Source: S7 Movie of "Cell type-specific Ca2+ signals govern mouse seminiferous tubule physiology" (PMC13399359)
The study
The authors image calcium in the cell types that build the seminiferous epithelium of the mouse testis (Sertoli cells, peritubular cells and germ cells), in acute tubule slices and in living anaesthetised mice, and test which mechanisms and hormones influence it.

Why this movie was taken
It is part of the description of Sertoli cell activity without experimental stimulation. It shows an isolated seminiferous tubule section from an adult male AMH-Cre × GCaMP6f mouse, in which Sertoli cells express the calcium sensor GCaMP6f (brighter when calcium rises). Sertoli cells are columnar and span the tubule wall from its base to the lumen. Imaging is semi-confocal, in vitro. Single panel: the file opens with a greyscale view under a title banner (its imaging mode is not stated); later frames use the inferno colour map, from black/purple (low relative calcium) to yellow (high). Playback is labelled 9x; slice recordings were generally acquired at 1–2 Hz. No clock is printed. Scale bar 25 µm.

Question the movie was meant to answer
How is calcium activity distributed within Sertoli cells in space and over time?

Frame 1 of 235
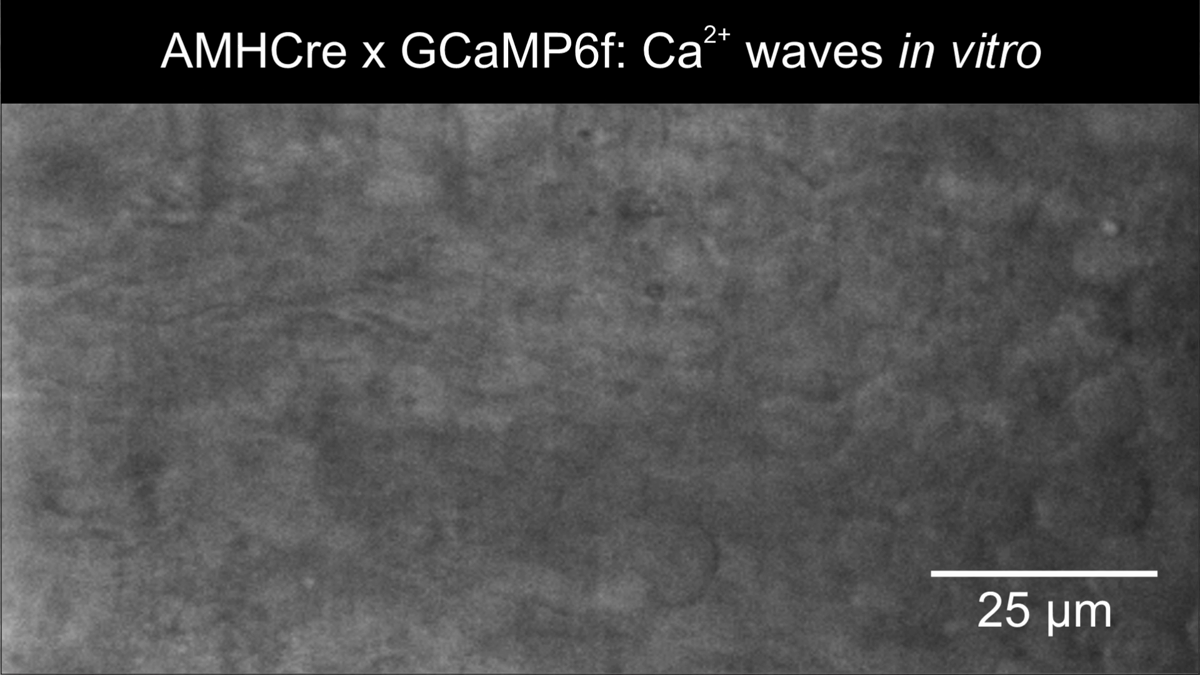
The seminiferous epithelium is a densely packed wall in which each Sertoli cell stands on the basement membrane and sends a branching cytoplasm up to the lumen, holding germ cells at successive stages in recesses along its sides. Neighbouring Sertoli cells seal to one another near the base to form the blood-testis barrier, and contractile peritubular cells wrap the outside. In other work, Sertoli calcium has been linked to hormone signalling, secretion and the remodelling of junctions and cytoskeleton as germ cells move and are released. Here AMH-Cre confines GCaMP6f to Sertoli cells, so a later rise in sensor signal should report their calcium and not that of the germ cells they enclose. With no stimulus given, the recording asks whether calcium rises fill a whole cell, stay in one part of it, or travel.

At this moment the tissue appears continuous and closely packed: faint rounded profiles roughly 8–10 µm across are probably germ cells, and fine wavy strands could be cell borders or peritubular material. Individual Sertoli cells and the base-to-lumen axis cannot be traced. Because the contrast mode of this opening view is unstated, it gives tissue context only, and the calcium state of the cells remains unknown.

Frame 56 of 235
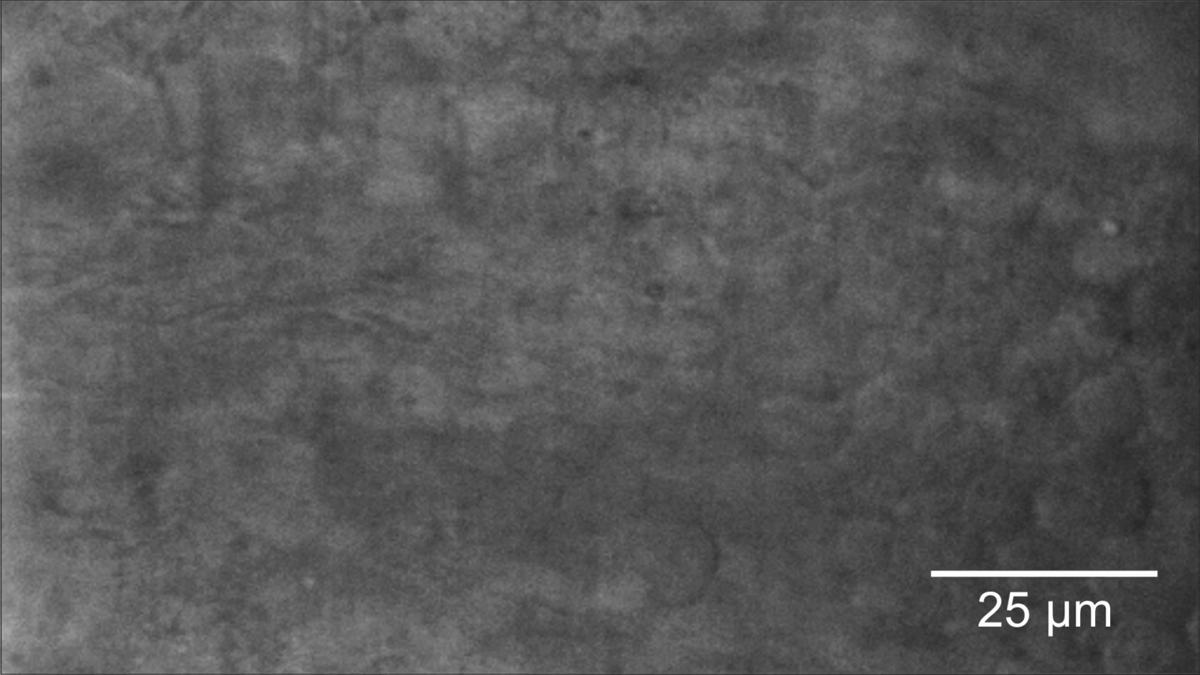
The epithelium shows no visible change over this stretch: the rounded profiles, probably germ cells, and the fine wavy strands keep their places and outlines. A banner now names this view as brightfield, which settles the contrast mode left open in the first note. The texture therefore comes from how cells and matrix absorb and bend light, and lighter or darker patches say nothing about calcium. Sertoli cells remain hard to pick out, as expected for thin cytoplasm wrapped around germ cells; GCaMP6f fluorescence will be needed to show which parts of the wall belong to them.

The stillness should not be read as physiological quiet. This view may be a single held image, so it cannot tell us whether peritubular cells contract or whether the Sertoli cells are signalling. The slight overall dimming by the end is uniform, so it is more likely a display transition than a tissue response.

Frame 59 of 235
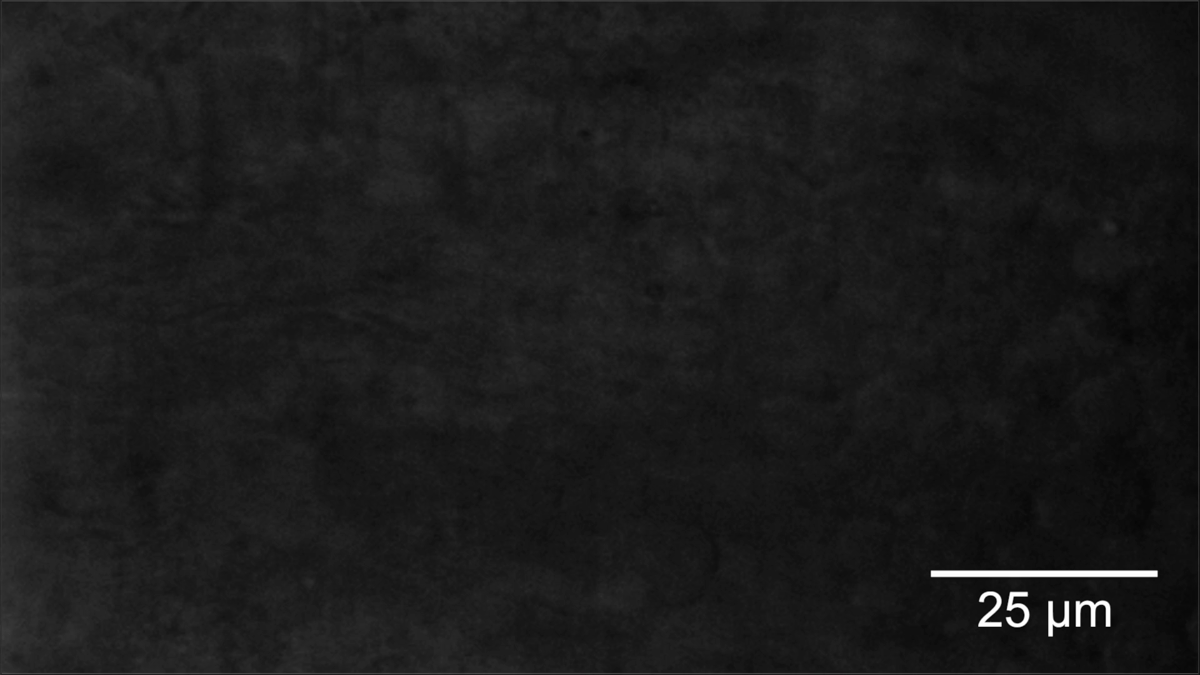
The epithelium itself does not visibly change here: the rounded profiles that are probably germ cells and the wavy strands near them keep their positions and outlines while the whole brightfield view fades almost to black. Because every part of the tissue darkens together within a few frames, and no cell shrinks, shifts or loses its border, this is an editing fade, which supports the display transition suggested in the last note. It reports neither a fall in Sertoli calcium nor a loss of tissue integrity.

The Sertoli cells' calcium state is therefore still unmeasured. If the view next switches to GCaMP6f fluorescence, signal should come only from Sertoli cytoplasm, so the germ cells should probably appear as dark gaps within it. The first fluorescence frames will then serve as the resting reference, and any sudden brightening at the switch should not be taken for a calcium rise.

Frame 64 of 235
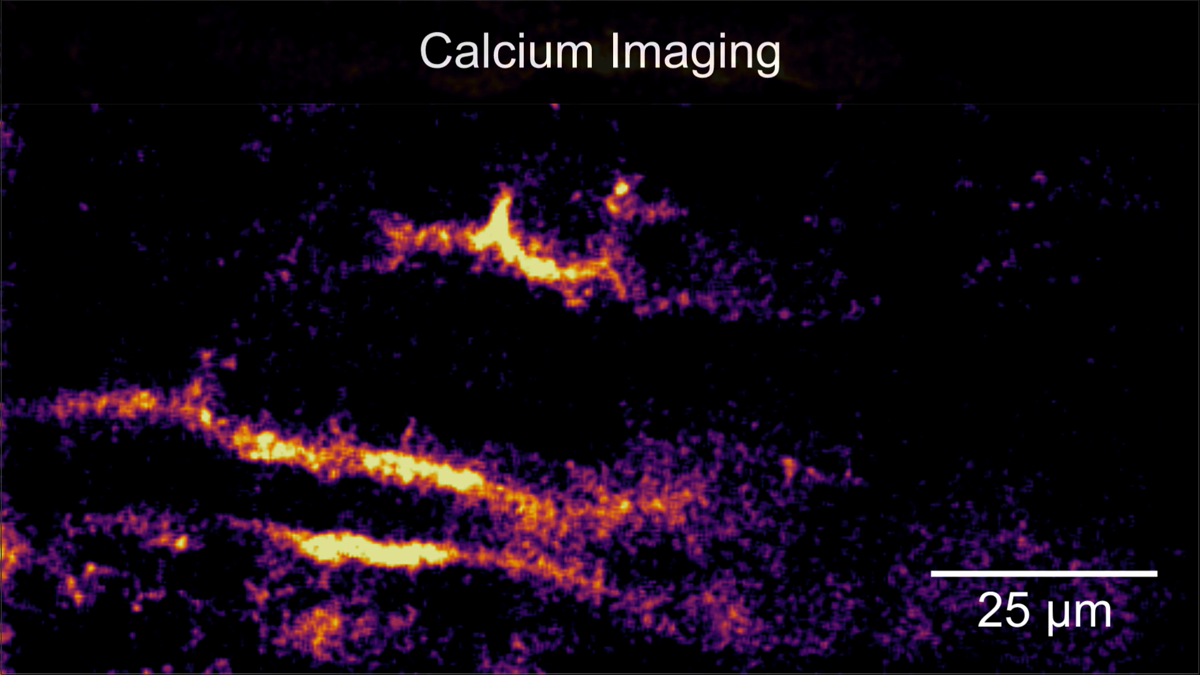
The Sertoli cells now come into view through GCaMP6f as slender, roughly parallel processes a few micrometres wide, the longest traceable for about 80 µm. This fits columnar cells spanning the wall, although which end is basal is not yet clear. Short side spurs probably mark cytoplasm reaching between germ cells. The dark spaces between processes fit unlabelled germ cells, as predicted, but could also include Sertoli cytoplasm too dim to display.

Signal is uneven within a process: stretches of roughly 15–25 µm are strongest and grade into much dimmer cytoplasm. Calcium may therefore be raised in only part of a cell, though thicker cytoplasm, more sensor or better focus could look the same until a segment changes. The whole pattern brightens together without moving, so this is a fade-in and not a calcium rise. My earlier plan to take these first frames as a resting reference was too confident, because some segments may already be active.

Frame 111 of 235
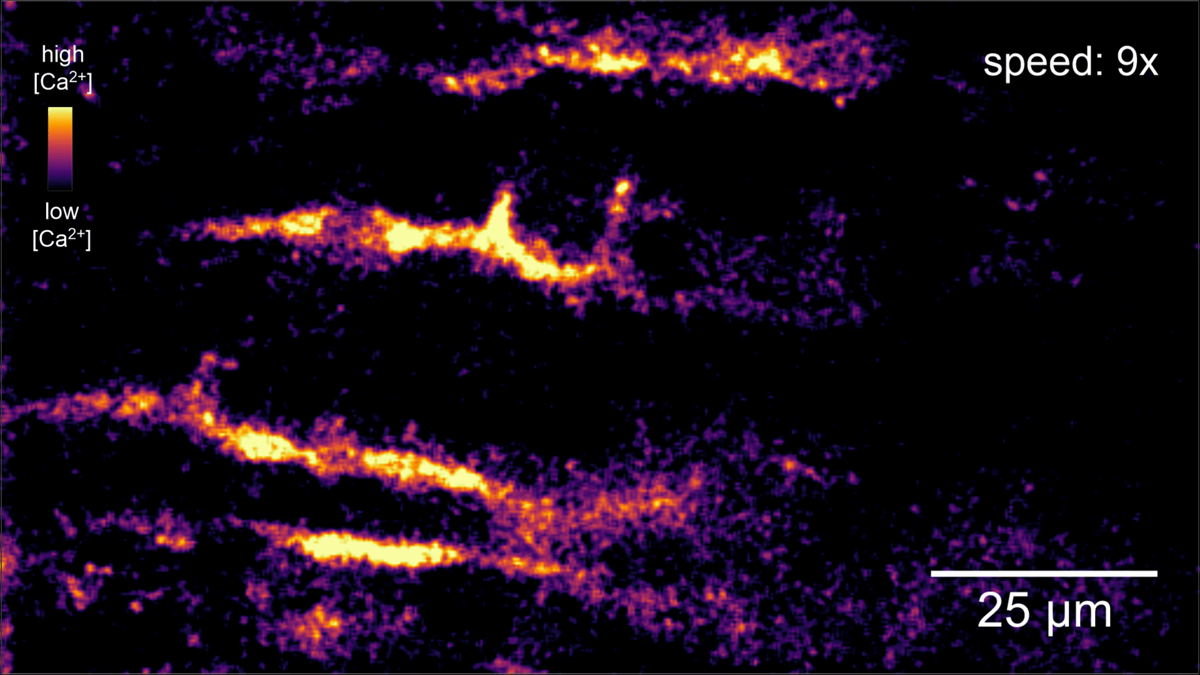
One Sertoli cell now raises calcium in a stretch of cytoplasm that was near background. The process with two side spurs gains about 20 µm of strong GCaMP6f signal continuous with its already active segment, and its thinner spur fills in too. Neighbouring processes keep their position and most of their pattern, so a focus shift or general brightening is unlikely: this is a local event in one cell, without stimulation.

The rise appears late and probably within seconds. Before it, even the speckle is identical, so the image was held, and that apparent steadiness says nothing about sustained calcium. The process near the upper edge was merely uncovered when the banner left.

Calcium may have spread from the active segment, perhaps through release from endoplasmic reticulum stores, but a separate rise beside it would look the same without intermediate steps. This strengthens the idea that parts of one cell can signal separately, although the steady bright segments could still reflect thicker cytoplasm or more sensor.

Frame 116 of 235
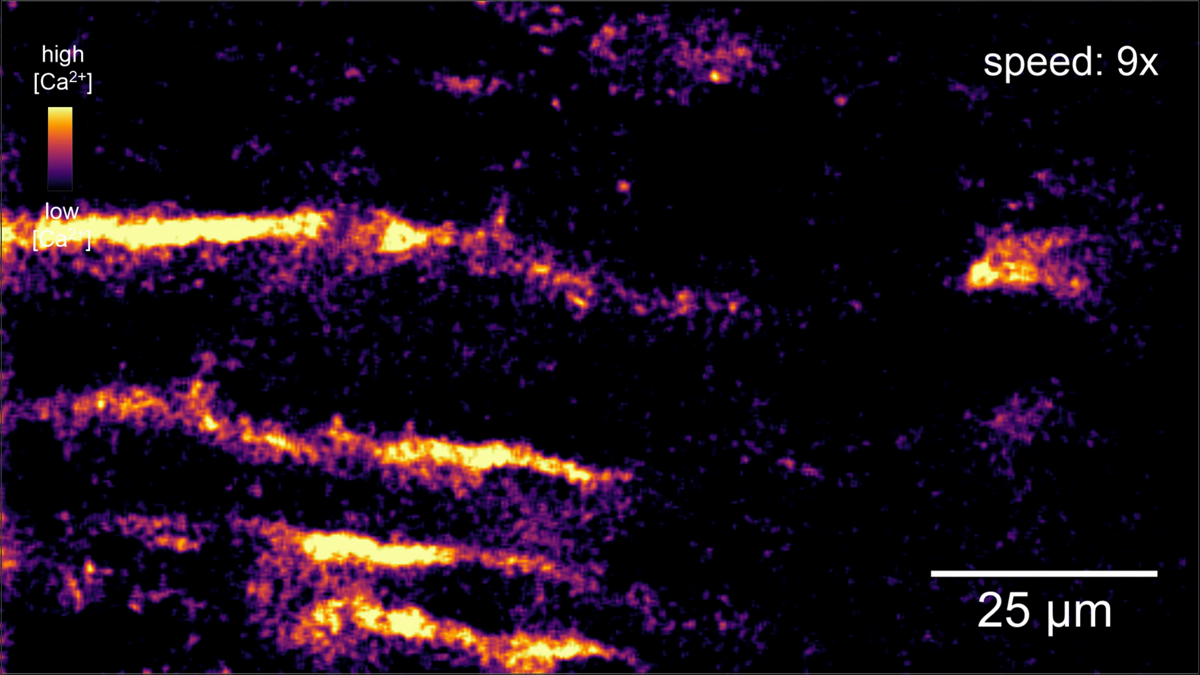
Calcium rises now travel along individual Sertoli cells. In the spurred process, the high-calcium zone runs about 20 µm away from the spurs within two frames, and only afterwards does the spur region decline, while the newly recruited stretch stays high. This stepwise order favours spread through the cytoplasm over a separate rise alongside, probably by regenerative release from endoplasmic reticulum, which this movie does not test.

Neighbouring cells keep their own timing. The lowest process lights up and extends the opposite way, and the cell at the upper edge fades. The process two above the lowest dims, while a slimmer process about 3 µm beside it ignites and extends about 20 µm, also in the opposite direction to the spurred cell's wave. Because the two keep separate lines, this is probably one process handing over to a neighbour or another limb, and not a rise moving along one process. An isolated patch flickers and then brightens, perhaps a cell end or a cell crossing the focal plane. Such different directions and timings argue against one shared wave or a focus shift.

Bright segments that faded were therefore at least partly raised calcium. The segment just above the lowest process stays bright, so sustained calcium, thicker cytoplasm or more sensor remain possible there.

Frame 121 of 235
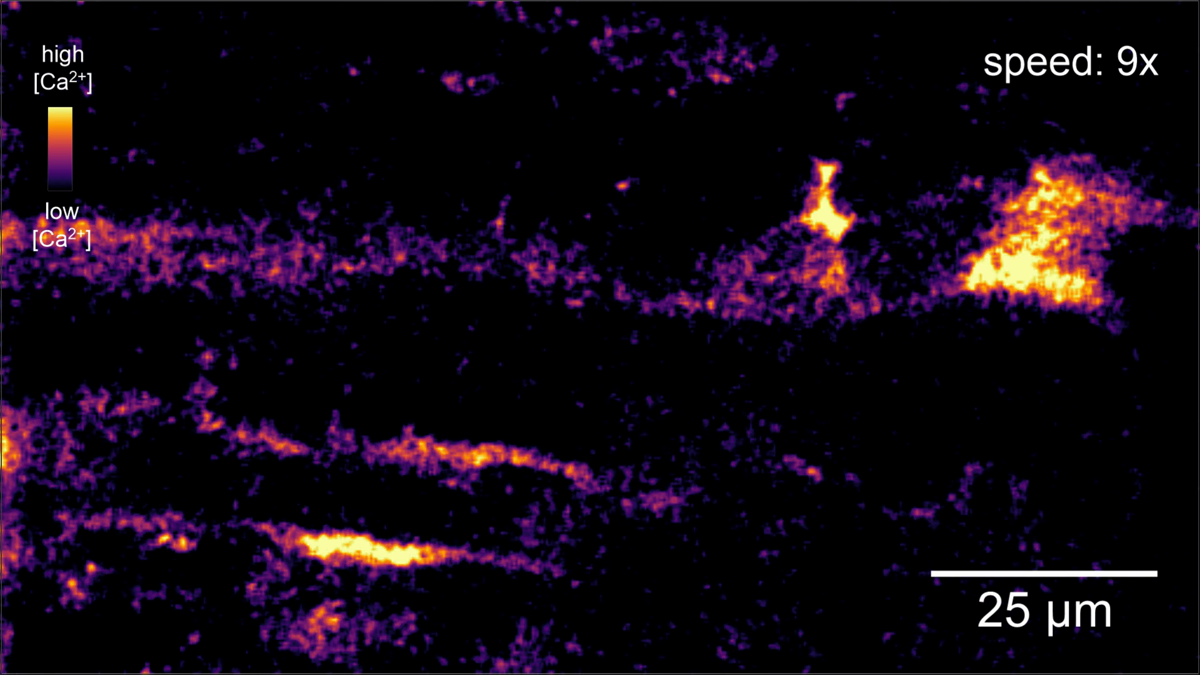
The spurred Sertoli cell now ends its calcium rise in the order it began: the spur side drops first, and the newly recruited stretch holds for about three frames before fading back toward the spur-free end over the last two. Its dim outline stays in place, so calcium fell without the cell leaving focus, probably through pumping into stores and out of the cell. The lowest process falls almost within one frame, while the one above stays high, showing that decay is also cell-specific.

Elsewhere, a broad, weaker rise briefly fills cytoplasm between two processes and curves around a dark space that is probably a germ cell, then fades. The isolated patch expands to about 18 µm tall, and a compact branch nearby lights up afterwards. A faint track links this region to the spurred process, favouring a connected cell end over a focus change, though overlapping neighbours remain possible. Calcium thus also rises in wide domains and side branches.

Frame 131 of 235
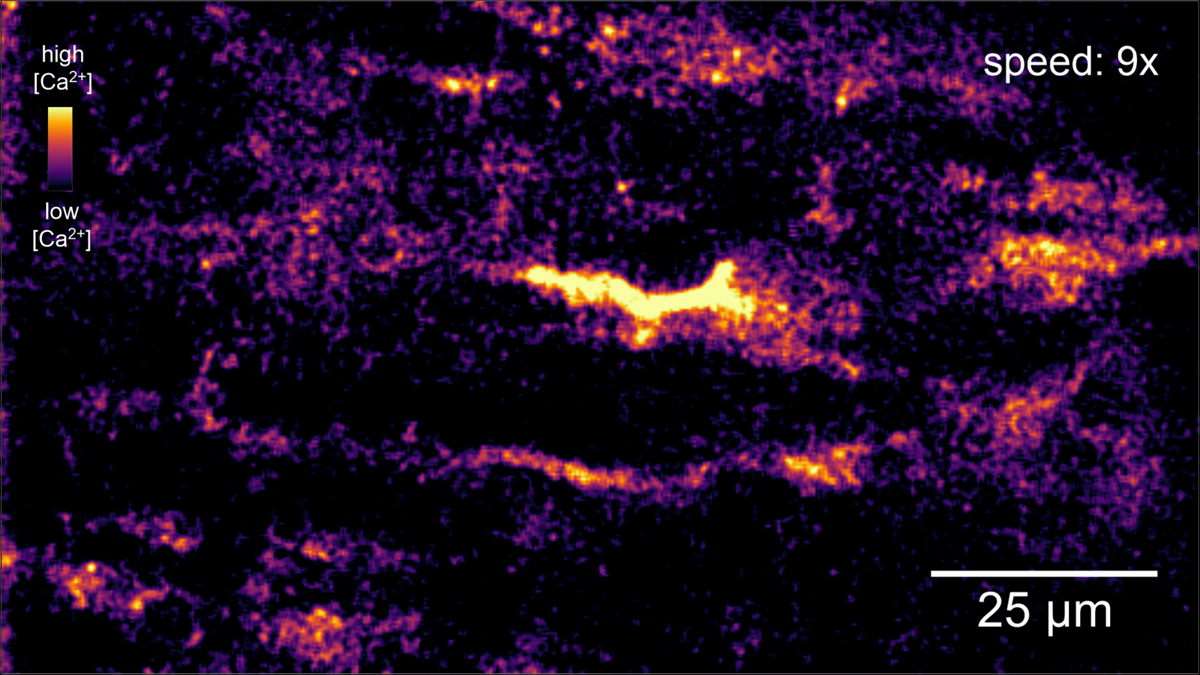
A second long Sertoli process now fires beside the spurred one, which stays dim. In frame 131 about 25 µm of it, with short spurs of its own, reaches high calcium within one frame, without stimulation. It follows a separate line about 3 µm from the stretch that carried the earlier wave and meets it only near the spurs, so this is a neighbour or another limb, and it does not show that the spurred stretch has refilled its stores. A diffuse rise beside its spur end strengthens one frame earlier, so activity probably entered there. The compact branch holds a plateau of about ten frames and drops as the process ignites, so even close compartments keep separate timing.

Early in this stretch a diffuse bridge drops from below the compact branch toward the lower group, with a hooked strand curving along a large dark space in frame 122, and it is gone by 125. It probably marks thin cytoplasm around germ cells.

The segment above the lowest process, which I left open as sustained calcium or more sensor, fades over a few frames, so it was largely a long calcium rise. The wide patch separates into limbs; a weaker arm crosses a dark space in frame 129, a compact spot lights in 130 and the slim lower process in 131. That order runs inward along the slim process, though overlapping cells could be responding in turn.

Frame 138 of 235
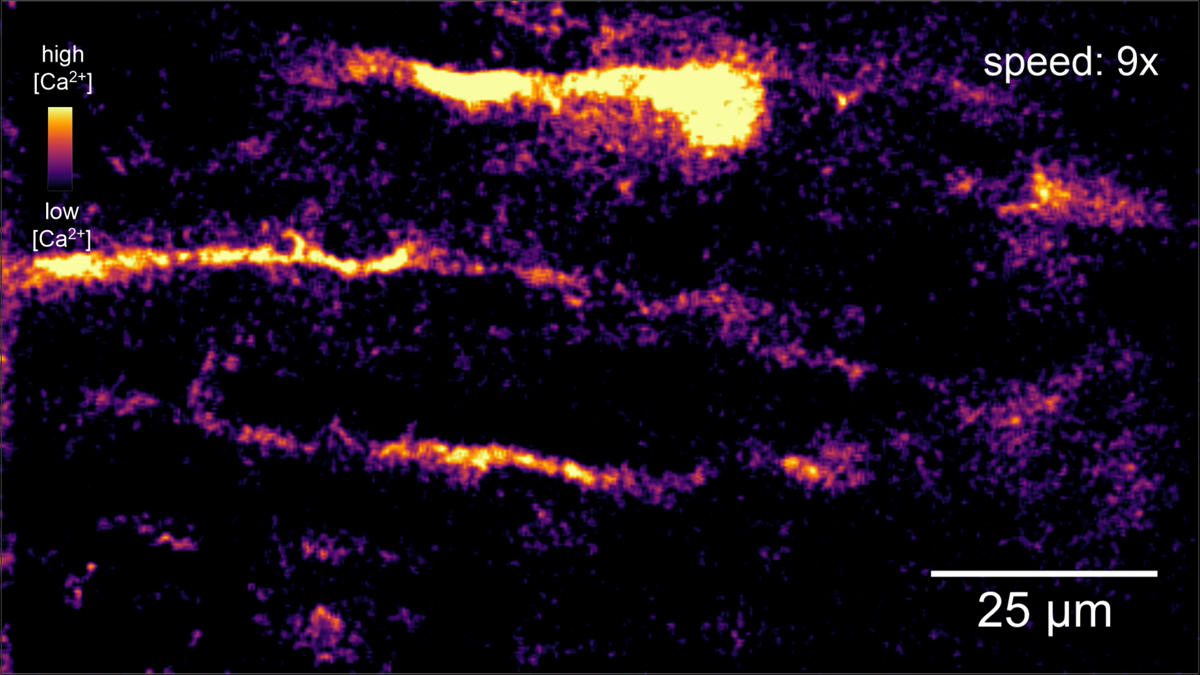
The second long process turns its local rise into a long calcium wave. From its spur region, the front advances roughly 15–20 µm per frame, away from the spurs, until more than 80 µm of process is high and it reaches the field edge. The spur region stays high meanwhile, then falls over the last two frames, while about 45 µm of the far stretch remains high. The spurred cell's earlier wave ran the same way at a similar pace along its own line, so neighbouring processes share a direction of travel and each may have a preferred trigger region. A front that advances without obvious weakening fits regenerative store release better than simple diffusion, though the movie does not test this.

As that wave recedes, a process at the upper edge ignites almost within one frame over about 38 µm, including a broad end that could be thicker cytoplasm. It lies about 3 µm from the slender stretch that faded there earlier, so it is probably another process. Here no direction can be resolved. Below, the slim lower process completes its inward rise by jumping to high calcium in frame 132 and then holds a somewhat lower plateau, while the wide patch fades and partly flares again, so cells still keep separate timing.

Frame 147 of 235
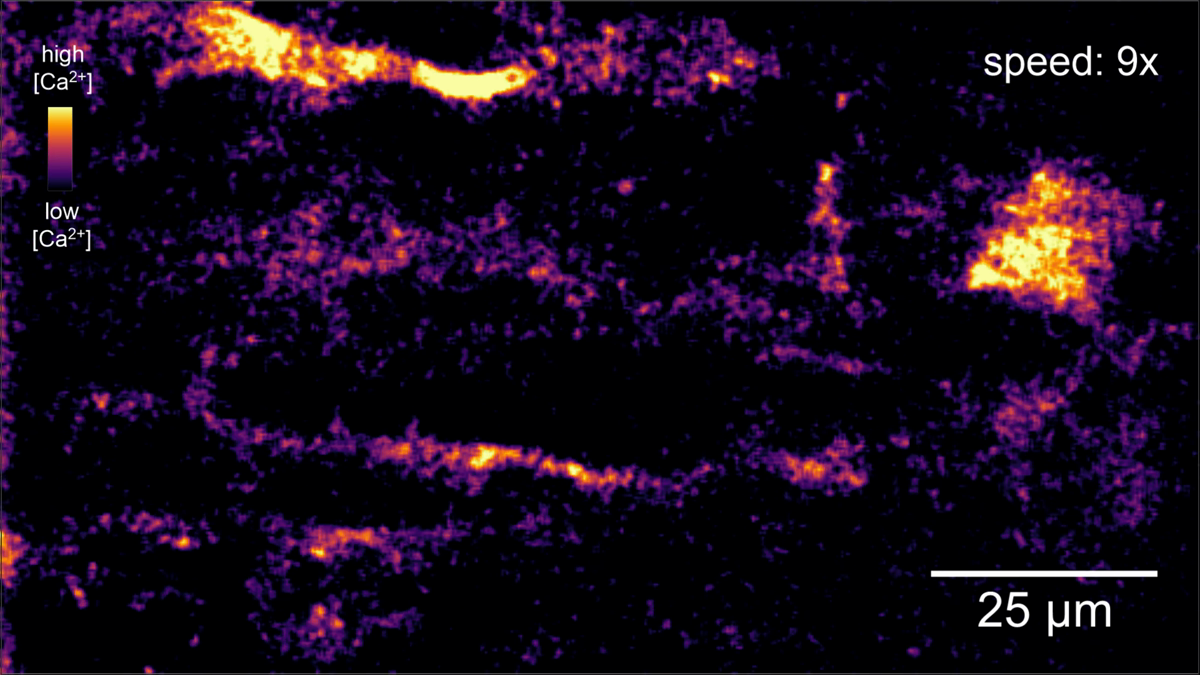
The swollen upper-edge Sertoli process turns its rapid ignition into a rise that spreads both ways. High calcium reaches about 24 µm further along the process in one frame, then appears beyond the broad region, across a weaker bridge, within two more. The broad region, earlier called an end, may therefore be a swelling midway along the cell, unless the far segment belongs to a neighbour. Recovery is ordered: the far segment fades first, then the broad region, while the opposite stretch stays high. Spread is faster than clearance, as expected if release is regenerative and pumps restore calcium more slowly.

The second long process ends its wave within about three frames. The wide patch then reignites at its lower limb, holds there, and finally fills upward, so local activity can precede a whole-domain rise. The compact branch, with a tail that makes it about 14 µm long and oriented across the main processes, begins to gain signal again at around the same time. The slim lower process keeps most of its plateau, arguing against tissue-wide synchrony.

